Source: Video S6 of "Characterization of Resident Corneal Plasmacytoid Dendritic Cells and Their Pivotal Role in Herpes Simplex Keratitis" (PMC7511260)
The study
The authors look for pDCs in the cornea, image them in uninjured, injured and virus-infected eyes, and test what they do during herpes simplex virus 1 (HSV-1) infection.

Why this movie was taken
It is one of a set of intravital multiphoton movies comparing pDCs in naïve corneas, after thermal cautery, after suture placement and after HSV-1. This one is the HSV-1 condition, day 5 after inoculation (McKrae strain, 2 × 10^6 PFU in the matching figure), in a DPE-GFP × RAG-1−/− mouse. Green is GFP, marking pDCs; blue is collagen (second-harmonic signal), outlining the stroma. A title card comes first, then a single 3D-rendered view, shown as a maximum-intensity projection. Stacks (3 µm z-steps, at least 130 µm deep) were taken every 60 s for at least 30 min. Scale bar 100 µm; the printed clock reads 0:34:05 at the end. A colour bar labelled Time is shown; the cyan shape near the scale bar is not explained.

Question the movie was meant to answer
Do GFP+ cells in the cornea change position or shape 5 days after HSV-1 inoculation, and if so how far, how fast and in what directions?

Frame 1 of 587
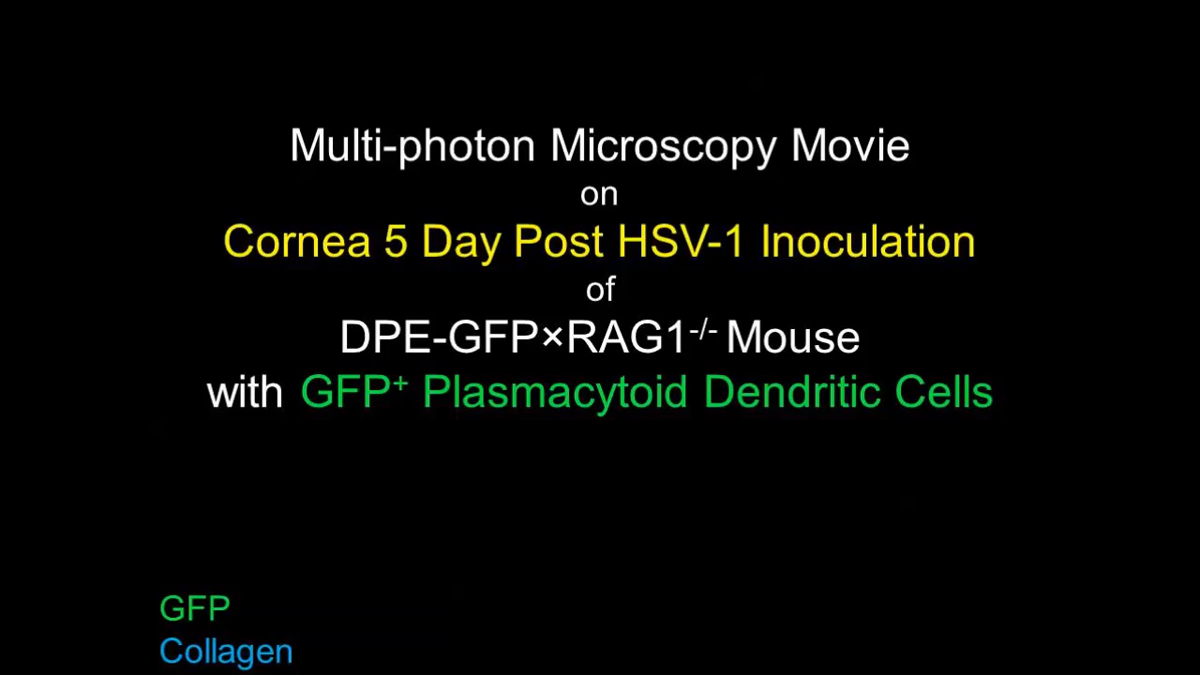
The system is the living mouse cornea, a normally avascular window in which an epithelium covers a stroma of stacked collagen lamellae, with blood vessels confined to the limbus at its rim. HSV-1 replicates in the epithelium and enters the sensory nerve endings there. In other tissues, plasmacytoid dendritic cells (pDCs) sense viral nucleic acid through endosomal TLR7 and TLR9 and secrete large amounts of type I interferon, which puts neighbouring cells into an antiviral state.

In DPE-GFP mice, CD4 regulatory elements drive GFP in T cells as well as pDCs. The RAG1 deletion removes mature T and B cells, so the remaining GFP should report mainly pDCs. It also means this cornea faces the virus without adaptive immunity, so any behaviour seen here cannot depend on T-cell help or antibody.

The experiment asks whether pDCs five days after inoculation stay put, probing with their processes, or crawl through the tissue, and whether any crawling shares a direction, as a chemokine gradient might produce. Second-harmonic signal from collagen gives the stromal reference.

This opening frame is only the title card, naming the day-5 HSV-1 condition. No cells or collagen are visible, so pDC number, shape and motility remain unknown.

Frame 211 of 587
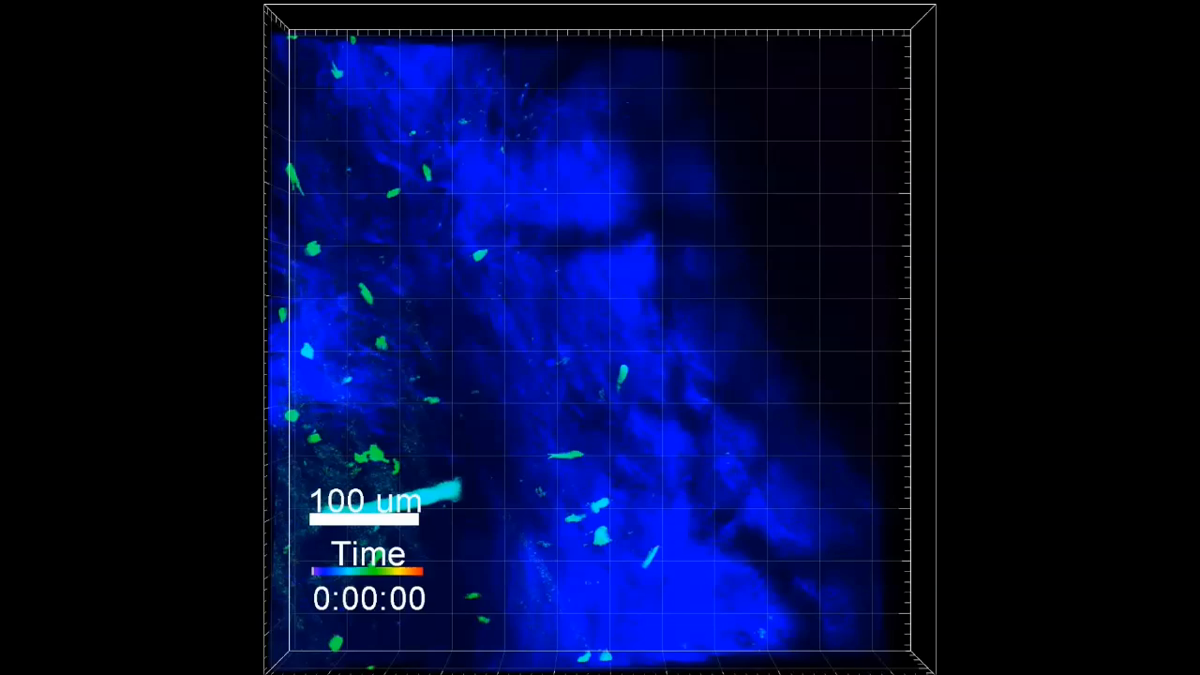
At the start of the recording, the day-5 infected cornea holds roughly thirty GFP+ cells, presumably pDCs, scattered singly or in small groups through and beside the collagen-rich stroma. Their shapes are mixed. Some are compact, about 10-15 µm across, while others are drawn out to about 30 µm, including one with a narrow, forked end and one with a rounded body and a thin tail. In other leukocytes such elongation often accompanies crawling, but it could equally reflect squeezing between lamellae or stationary probing, and a single time point cannot separate these. The long axes share no obvious direction, so nothing yet suggests a common guidance cue.

The collagen signal is patchy, possibly from oedema or infiltration, though corneal curvature and depth could do the same. The GFP-free corner also lacks collagen signal, so it is not evidence that pDCs avoid it. The roughly 100 µm bar beside the scale is too large for a pDC. Its soft edges and signal in both channels suggest an object in the sample, perhaps a fibre, but it remains unidentified.

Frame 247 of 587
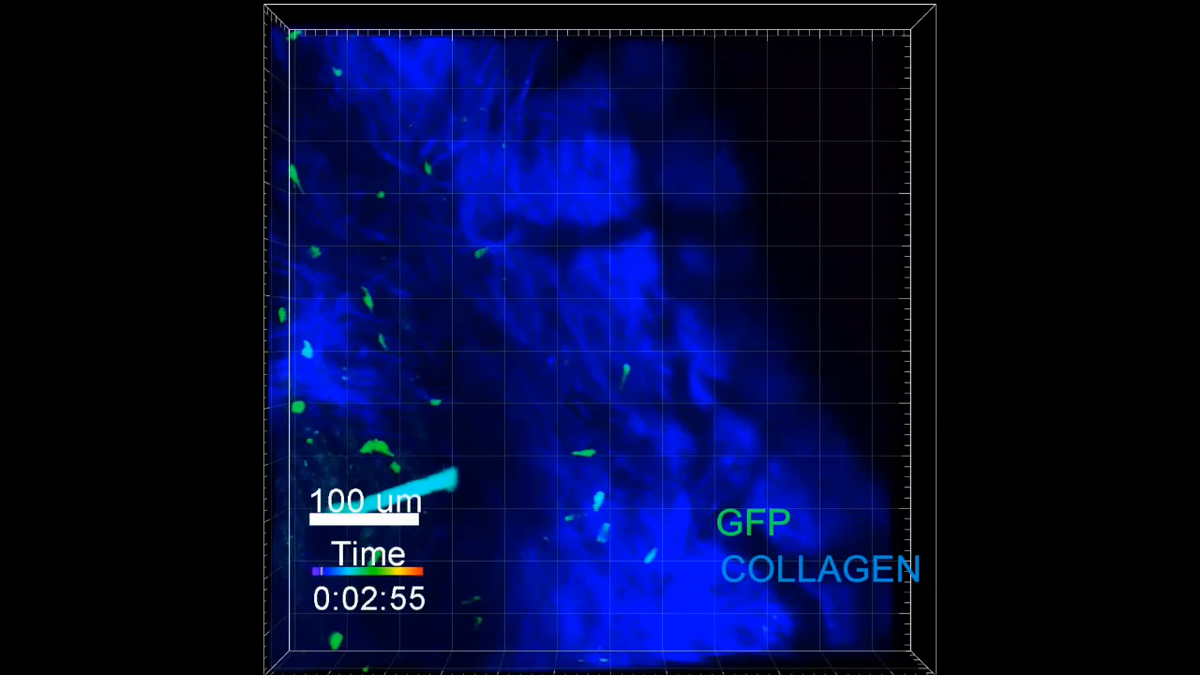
Some pDCs are now crawling, while others hold their ground. The forked cell answers the earlier question: within the first minute it pulls in the forked end, then moves away from it over the next two, its front advancing about 10 µm (roughly 3-4 µm/min). The fork was therefore a trailing tail, with rear retraction outpacing front advance, probably through actomyosin contraction as in other amoeboid leukocytes. A small cell deeper in the scattered group shifts about 10 µm the opposite way, and a rounder one a similar distance obliquely. The club-shaped cell barely moves, though its tail thins. Fixed neighbours argue against simple sideways tissue drift, and the differing headings give no sign yet of a shared gradient.

Many cells look smaller or fainter after the first minute while the collagen texture changes, so a depth shift could explain apparent shrinkage or loss. The large unidentified object shifts by a few microns as well, as something lying in the sample would.

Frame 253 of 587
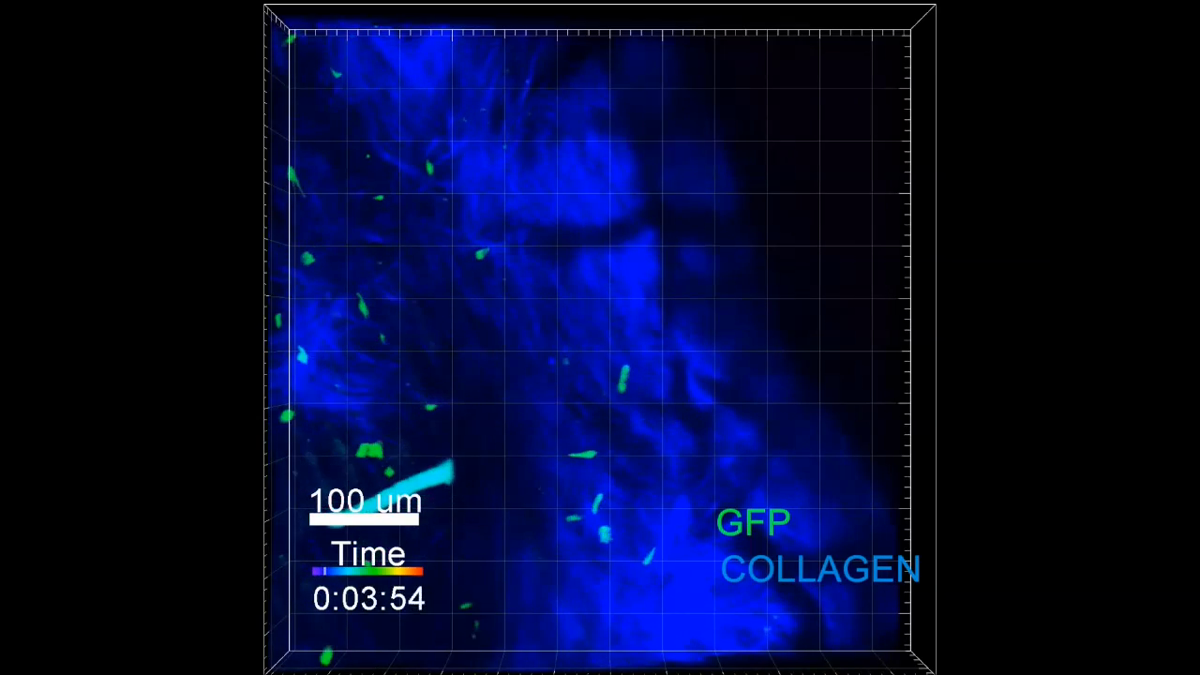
The pDCs over the denser collagen mostly remodel in place this minute. The club-shaped cell changes most: its head stays within a few microns while the thin process behind it thickens into a rod about 25 µm long. Cytoplasm has probably flowed into the process, making it a possible new front, so calling it a tail was premature, although a small depth shift could also bring more of it into view. Below it, one of the clustered cells narrows and another becomes more compact, with little net travel. Across the stroma, the large arched cell shortens from about 35 to 25 µm as its side extension disappears, probably by retraction.

Many pDCs around that arched cell shift about 5-15 µm in roughly the same direction. A shared cue could do this, but simultaneous steps by separate cells, with cells elsewhere nearly fixed, suggest local tissue deformation or a depth or registration shift. My earlier argument against drift therefore does not hold for this region, and one-minute displacements here are not reliable crawling speeds.

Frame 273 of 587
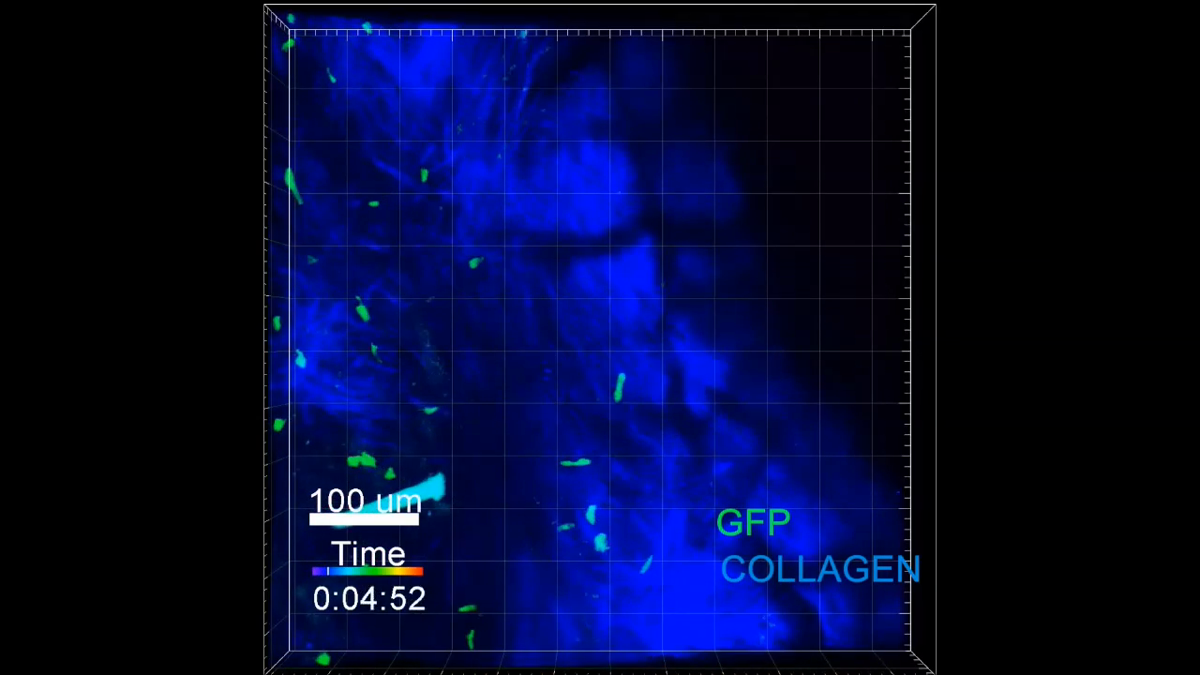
Most of this minute's pDC displacement is passive: the cornea itself moved, probably through a small eye movement, breathing or imperfect registration. Collagen landmarks and pDCs over them share a step of about 8-9 µm in nearly the same direction, and the rod-shaped pDC keeps its length and its place against the collagen. Last minute's thickened process has therefore not yet led an advance. The large object moves too, as expected for something lying in the sample.

Against that shared motion, pDCs still change shape. The wedge-shaped cell becomes a more even, slightly pinched rod, with a few microns' extra reach at its thin end, probably as cytoplasm redistributes. One clustered neighbour shortens and thickens. Deeper in the scattered group, one pDC fades to a speck while others enlarge, which may be depth shift. Cells appearing at the field's edge were probably carried in by the same motion, so they are not evidence of recruitment.

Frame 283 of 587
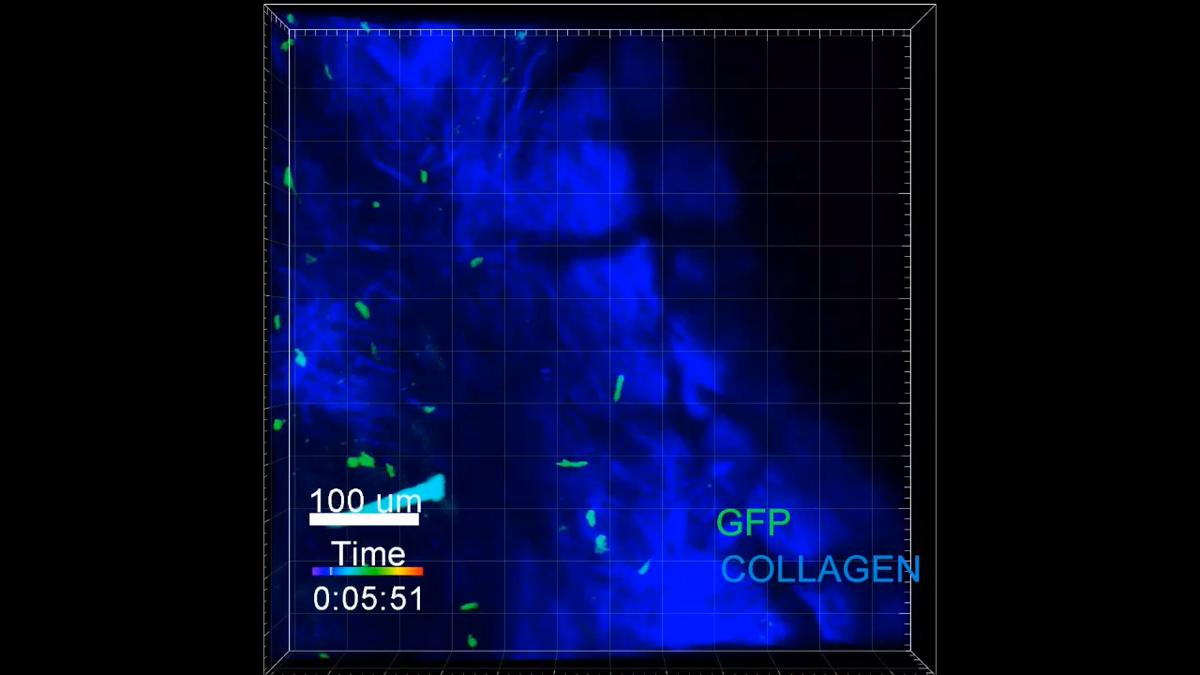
With the cornea much steadier this minute (collagen shifts by less than 1 µm), most pDCs prove to be nearly stationary and to change outline more than position. The rod-shaped cell over the collagen keeps its length and place within about 2-3 µm, so its thickened process still has not led an advance. The pinched rod below it shifts about 4 µm along its long axis, tapering at the rear as its middle fills, which fits slow crawling powered by cytoplasmic flow. With the collagen nearly still, most of this step is the cell's own. It points back the way the cell came in the opening minutes, so the former rear is now leading and the cell has probably reversed its polarity.

Among the scattered pDCs, one loses a fine process and becomes a smooth oval, and an elongated cell near the lower edge rounds up, probably by cortical contraction. The long cell at the opposite margin also loses most of its tail. However, other cells shrink or fade at the same time, including the small one beside the clustered pair, so a depth shift may explain part of this. No common heading appears.

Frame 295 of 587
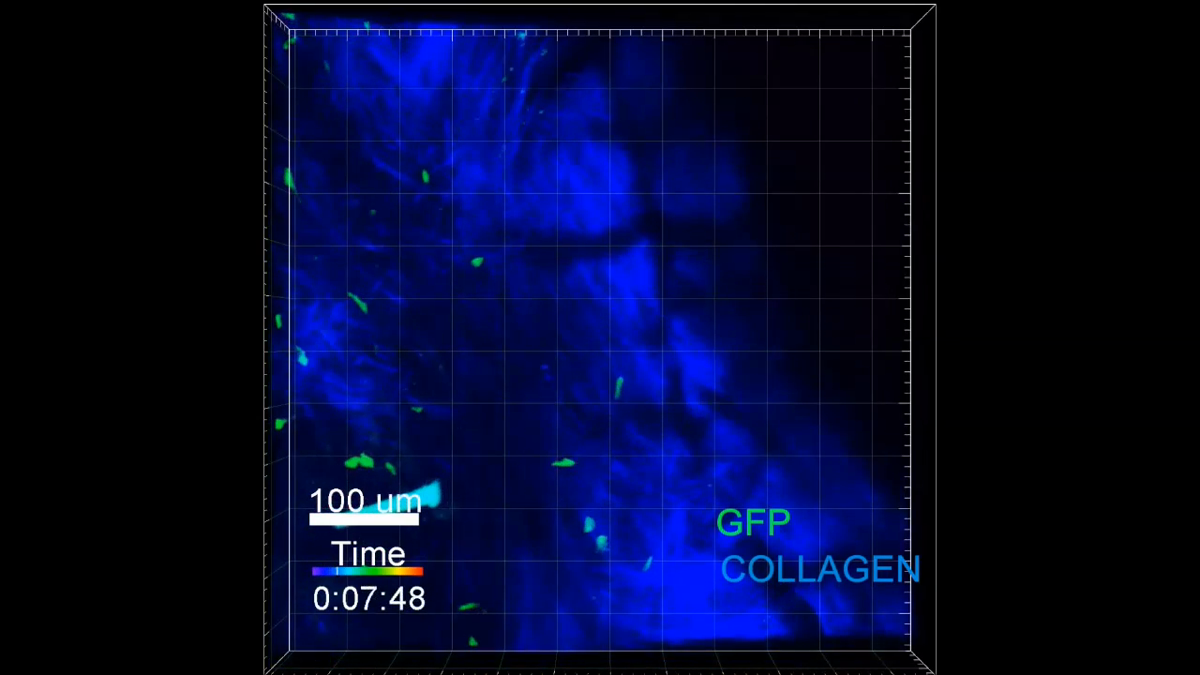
With most pDCs fixed to within about 2 µm over these two minutes, individual behaviour stands out: a few pDCs creep while most remodel in place. A small pDC in the scattered group moves about 11 µm past nearly still neighbours, in similar steps each minute (5-6 µm/min), the best evidence so far for active crawling. The large unidentified object also shifts that way by several microns, so local drift may contribute, though the collagen stays within about 1 µm.

The pinched rod withdraws about 12 µm of its narrow end, mostly in the first minute, while the opposite end gains 3-4 µm and thickens. The end now retracting led its opening advance, so the cell has turned round, with rear contraction probably pushing cytoplasm toward the new front. The rod over collagen keeps its head in place as its process shortens, then partly re-extends, thinner; my "possible new front" reading now looks wrong, and probing fits better. The smooth oval stretches into a thin, roughly 25 µm spindle, showing that rounding was reversible. One body of the clustered pair creeps about 7 µm toward its stationary partner. Headings remain mixed; several faint pDCs dim, perhaps through depth shift.

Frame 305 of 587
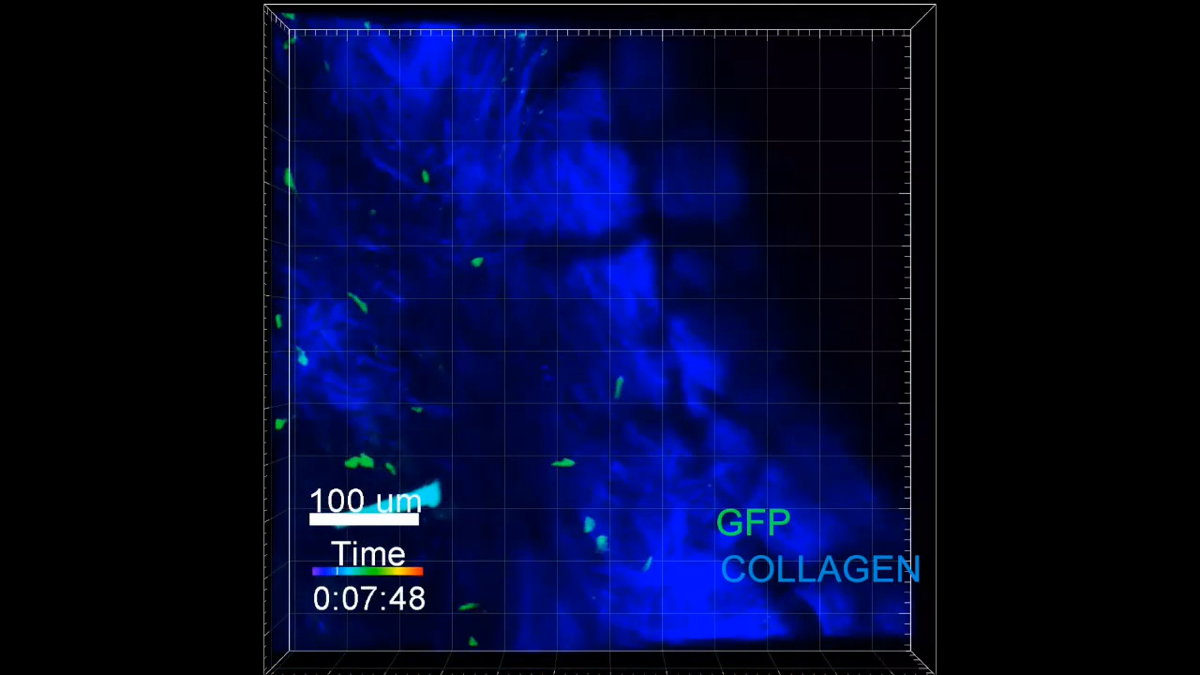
No biological time has passed. The printed clock still reads 0:07:48, and each pDC, the collagen texture and the large unidentified object keep the same outline and place, so this is the same stack held on display. It therefore cannot count as a pause in crawling, and says nothing new about whether the small pDC's 5-6 µm/min creep continues or whether the thin spindle and the pinched rod go on reshaping.

The held view does expose one caution about cell identity. The large object carries signal in both the GFP and collagen channels although little collagen surrounds it, so it is probably autofluorescent or strongly scattering material. The clustered pair and one cell in the collagen patch among the scattered pDCs show similar mixed signal. They may simply be pDCs overlying collagen in the projection, but calling them pDCs is less secure than for the purely GFP+ cells.

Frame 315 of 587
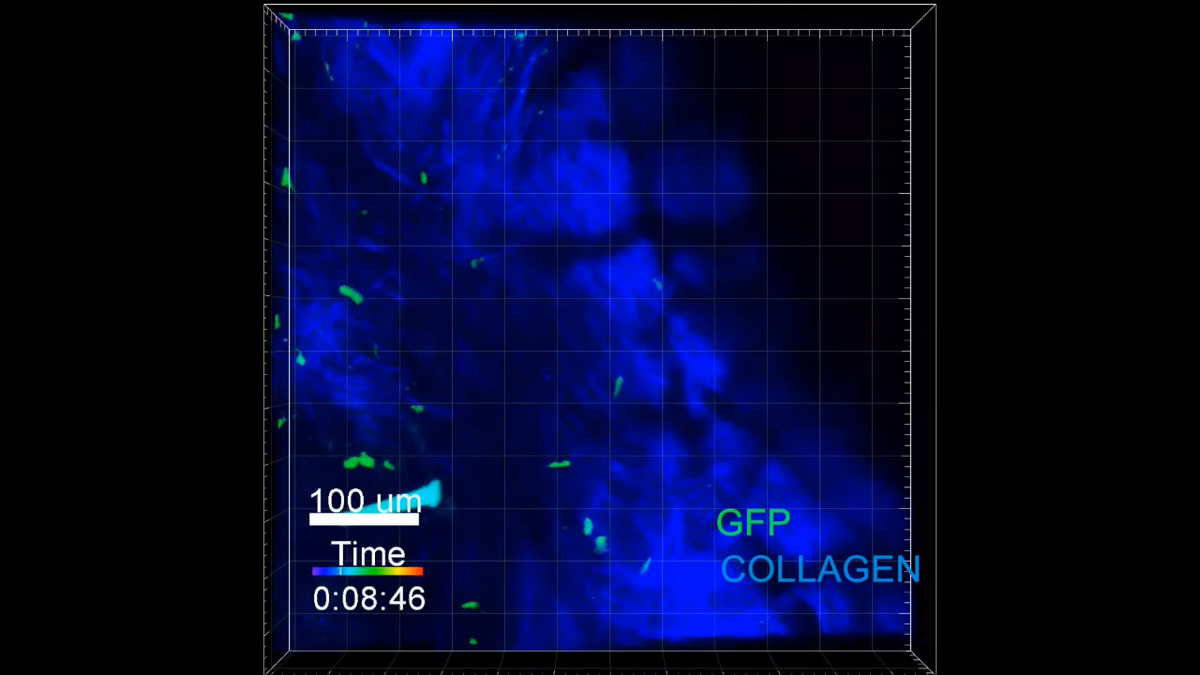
One pDC, probably the cell that had stretched into a thin spindle, now moves as a unit, giving the clearest step so far. Its leading end advances roughly 10 µm along its long axis while its rear follows by nearly as much, and the body thickens into a rod about 25 µm long. Nearby cells and the large unidentified object stay within about 2 µm, so lateral drift cannot explain it. Elongation thus came before displacement, as expected if actin-driven extension is followed by rear contraction, though one step does not establish persistence.

Most other pDCs stay put: the rod over collagen and the clustered pair barely change, while the pinched rod thins and shifts only 3-4 µm. A compact pDC in the mid-stroma shrinks and dims, and a small mixed-signal spot appears at a collagen edge. Because collagen brightness also changes subtly, a depth shift may explain both, so neither demonstrates loss or recruitment of pDCs.

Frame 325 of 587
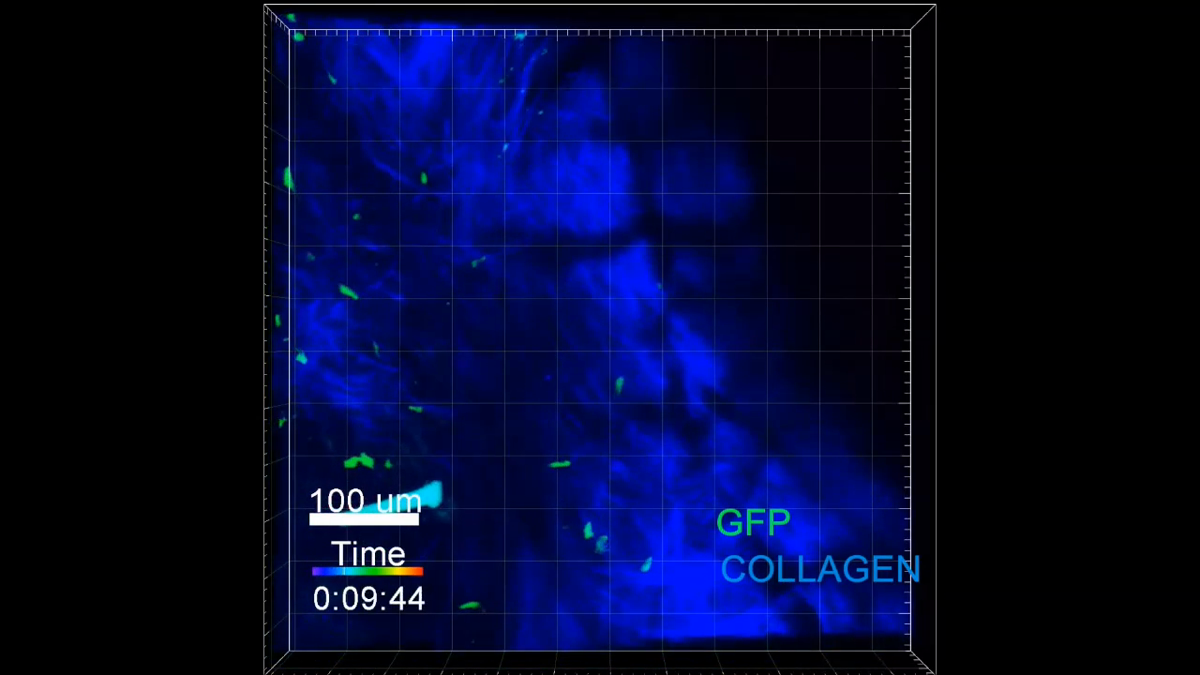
Most pDCs hold position while their bodies remodel, and the rod that had just taken the clearest step does not repeat it. One end stays within a few microns of its place while the other draws in about 6 µm, leaving a thinner cell about 20 µm long. Cortical contraction is the probable cause, and because it is the rear that comes in, this may complete the previous step. The rod over collagen likewise shortens from about 20 to 15 µm and thickens around a nearly fixed centre. The pinched rod stays within 2-3 µm. In the clustered pair, the upper body creeps another 4-5 µm toward its compact partner, which does not move, so the gap is closing by one-sided crawling. The mixed-signal cell beside the pair broadens at one end.

The mixed-signal spot that appeared at the collagen edge has almost vanished, which further weakens any reading of recruitment. A small cell near the lower edge also drops out of view, while a faint one among the scattered pDCs brightens about 7 µm from its earlier place. With losses and gains occurring together, pDCs moving in depth or a small focal shift could explain these changes; cell death or arrival is not shown.

